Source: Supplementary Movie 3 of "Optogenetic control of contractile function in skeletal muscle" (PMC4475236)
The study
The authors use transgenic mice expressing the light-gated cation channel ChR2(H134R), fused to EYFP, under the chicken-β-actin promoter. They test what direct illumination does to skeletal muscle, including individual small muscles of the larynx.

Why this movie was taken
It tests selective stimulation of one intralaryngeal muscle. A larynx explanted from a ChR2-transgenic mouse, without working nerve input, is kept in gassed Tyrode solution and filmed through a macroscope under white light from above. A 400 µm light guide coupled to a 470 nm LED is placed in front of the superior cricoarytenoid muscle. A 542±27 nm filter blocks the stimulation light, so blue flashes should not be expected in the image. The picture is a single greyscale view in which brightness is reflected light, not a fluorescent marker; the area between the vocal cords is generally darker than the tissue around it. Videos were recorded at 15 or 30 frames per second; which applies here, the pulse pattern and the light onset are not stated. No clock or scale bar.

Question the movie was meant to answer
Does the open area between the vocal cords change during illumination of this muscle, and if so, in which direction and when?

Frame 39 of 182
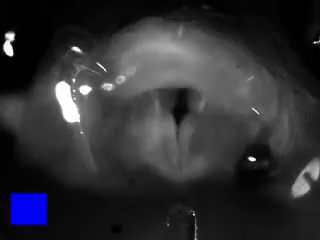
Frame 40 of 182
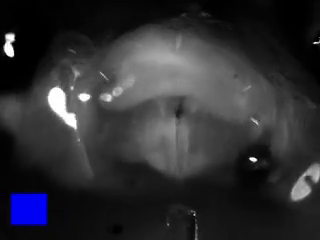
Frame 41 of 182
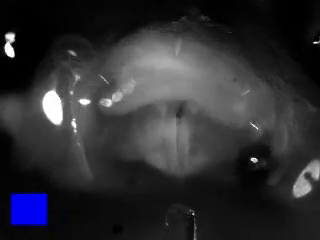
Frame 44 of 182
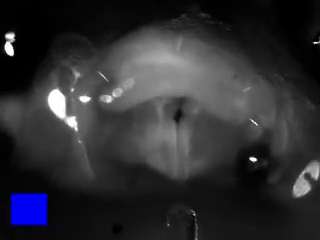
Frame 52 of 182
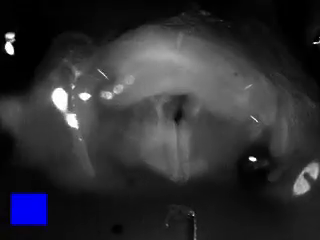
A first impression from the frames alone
Light aimed at one small muscle moves much of the larynx, not only the fold edges. Seen: at frame 40 the arch, the short streak near its apex, the lateral strip and its small fixed glint, and the landmark on the opposite flank all move toward the folds and the light guide. They peak at 41-42, fall back by 52, hold, and move away again from 100-101. The folds' end nearest the guide and the reflections outside the larynx stay almost in place, so this is neither camera shift nor simple bath refraction. The notes describe arch overhang but not this movement of both flanks. Inference: the distance between the arch side and the arytenoid side shortens. A thyroarytenoid-like pull or a cartilage tilt could do this, so either light recruits more than the named muscle, or one small muscle moves the whole linked framework. This bears directly on whether the stimulation is selective.

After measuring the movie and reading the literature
Light on one throat muscle shifts the larynx
In one light episode in one isolated mouse larynx, light aimed at a small vocal-cord-closing muscle narrowed the gap between the cords and at the same time pulled the opposite arch, and to a lesser degree both sides, toward the light.

What cannot be tested comes first: these files hold no cut-muscle, displaced-spot or side-view experiment, so the cause of the movement, and hence selectivity, stays open. This is one larynx and one light episode.

Within it, the movement is clear. Landmarks are steady before light. The marker appears at frame 39, and at 40 the arch streak has moved 10 px toward the guide, reaching 15 px at 41-42. A pigment dot on the arch, which cannot be a sliding reflection, moves 13 px. The left lateral streak moves 8 px and the right flank 4 px: 7 of 7 arch and flank landmarks go guideward. The dish dot and guide tip stay within about 1 px, excluding camera shift.

The first reading needs correcting. The fold end near the guide is not almost still; it moves 5 px toward the arch at peak. The left side moves slightly outward, not toward the folds. The reflections outside the larynx also wander. The projected arch-to-fold-end distance falls 14% at peak and 5% later. Shortening fits better than translation or rotation, but mainly because of the fold end: without that landmark the errors are 2.6 against 3.3 px. Tilt out of the picture plane could look the same.

The response decays while light continues, drops at 100-101 and leaves about 1 px at the end. Closure is not just arch overhang: in rows the arch never reaches, dark pixels fall from 99 to 0 at peak and about 57 later, at unchanged brightness and with the same sign at four thresholds. A half-depth width shows the peak closure but only a small sustained one.

In 2 of 2 other larynx movies, aimed at the posterior cricoarytenoid, the arch also moves with light, but away from the guide or sideways, and only briefly in the AAV larynx. Framework movement is therefore ordinary here and its direction differs with the named target, though in different specimens.

Every laryngeal muscle expresses the channel. Part of the thyroarytenoid reaches the rodent alar cartilage (PMC5717665), and muscle-driven thyroid rotation is already modelled (PMC8742360). Spread of light to neighbours and passive transmission from one muscle are about equally likely; this is inference.

The paper reports only that the cords close, as proof of selectivity; Figs 6 and 7 plot opening alone. The framework displacement is real and undescribed, but mechanically expected: a modest caution on the word "selective", not a new mechanism.

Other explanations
1. Light also recruits thyroarytenoid (including its alar part), lateral cricoarytenoid or cricothyroid: about 0.45. For: all laryngeal muscles express ChR2-EYFP (paper text; Fig. 6b); large arch movement; part of the thyroarytenoid inserts on the alar cartilage (PMC5717665). Against: linked cartilages could transmit one muscle's pull. Untested.
2. Cartilage tilt or out-of-plane rotation contributes: about 0.5. For: more arch overhang, 3.3 px residual after the shortening fit, weak preference without the fold end. Needs a side view. Untested.
3. Camera, dish or guide motion: <0.02. Dish dot and guide tip stay put; landmarks move in opposite directions.
4. Sliding glints or bath surface as the whole cause: <0.03. The pigment dot and apex streak give the same shift. Some bath-surface motion is likely, since outer reflections wander.
5. Heat or light pressure: <0.03. Motion decays while light continues and is opposite in Movie 2. No non-expressing larynx was filmed; Fig. 5's EGFP control is soleus force (caption only).

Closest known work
Nearest: PMC4475236 (opened): same movie, reports cord closure. Left as new: the measured arch and flank displacement and the shortening, in one episode. 
PMC8742360 (opened, passages): models cricothyroid contraction rotating the thyroid, weakly opposed by thyroarytenoid; the idea that muscles move the framework is known, but this is a model of other muscles. 
PMC5717665 (opened, passages): thyroarytenoid fibres on the alar cartilage predicted to narrow the ventral pouch entrance; anatomy, no stimulation. 
PMC8600253 (opened, passages): names mouse muscles including the alar thyroarytenoid; no mechanics. 
PMC8053590 (opened, passages): mentions the alar cartilage only. 
PMC6071248 (opened): no match for optogenetic or channelrhodopsin. 
Ten searches gave no open paper stating the mouse superior cricoarytenoid's attachments or tracking the framework during optogenetic closure; older closed anatomy papers could not be read.

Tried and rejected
First tracking run used a 14 px window and clipped the arch peak; redone with 24 px. Fold-edge template failed (r about 0.7) and was not used. A broad dark-area count mixed in dark bath and was replaced by a count inside the gap, checked at four thresholds and by half-depth width; the width gives only a small sustained narrowing. The unadjusted affine residual (2.8 px) was replaced by fits that count parameters and leave one landmark out: full affine is no better than simple shortening, and the preference weakens without the fold end. Movie 2's hair and Movie 4's left-texture templates were caught by the blue marker; Movie 4's fold-tip template hit the search limit.

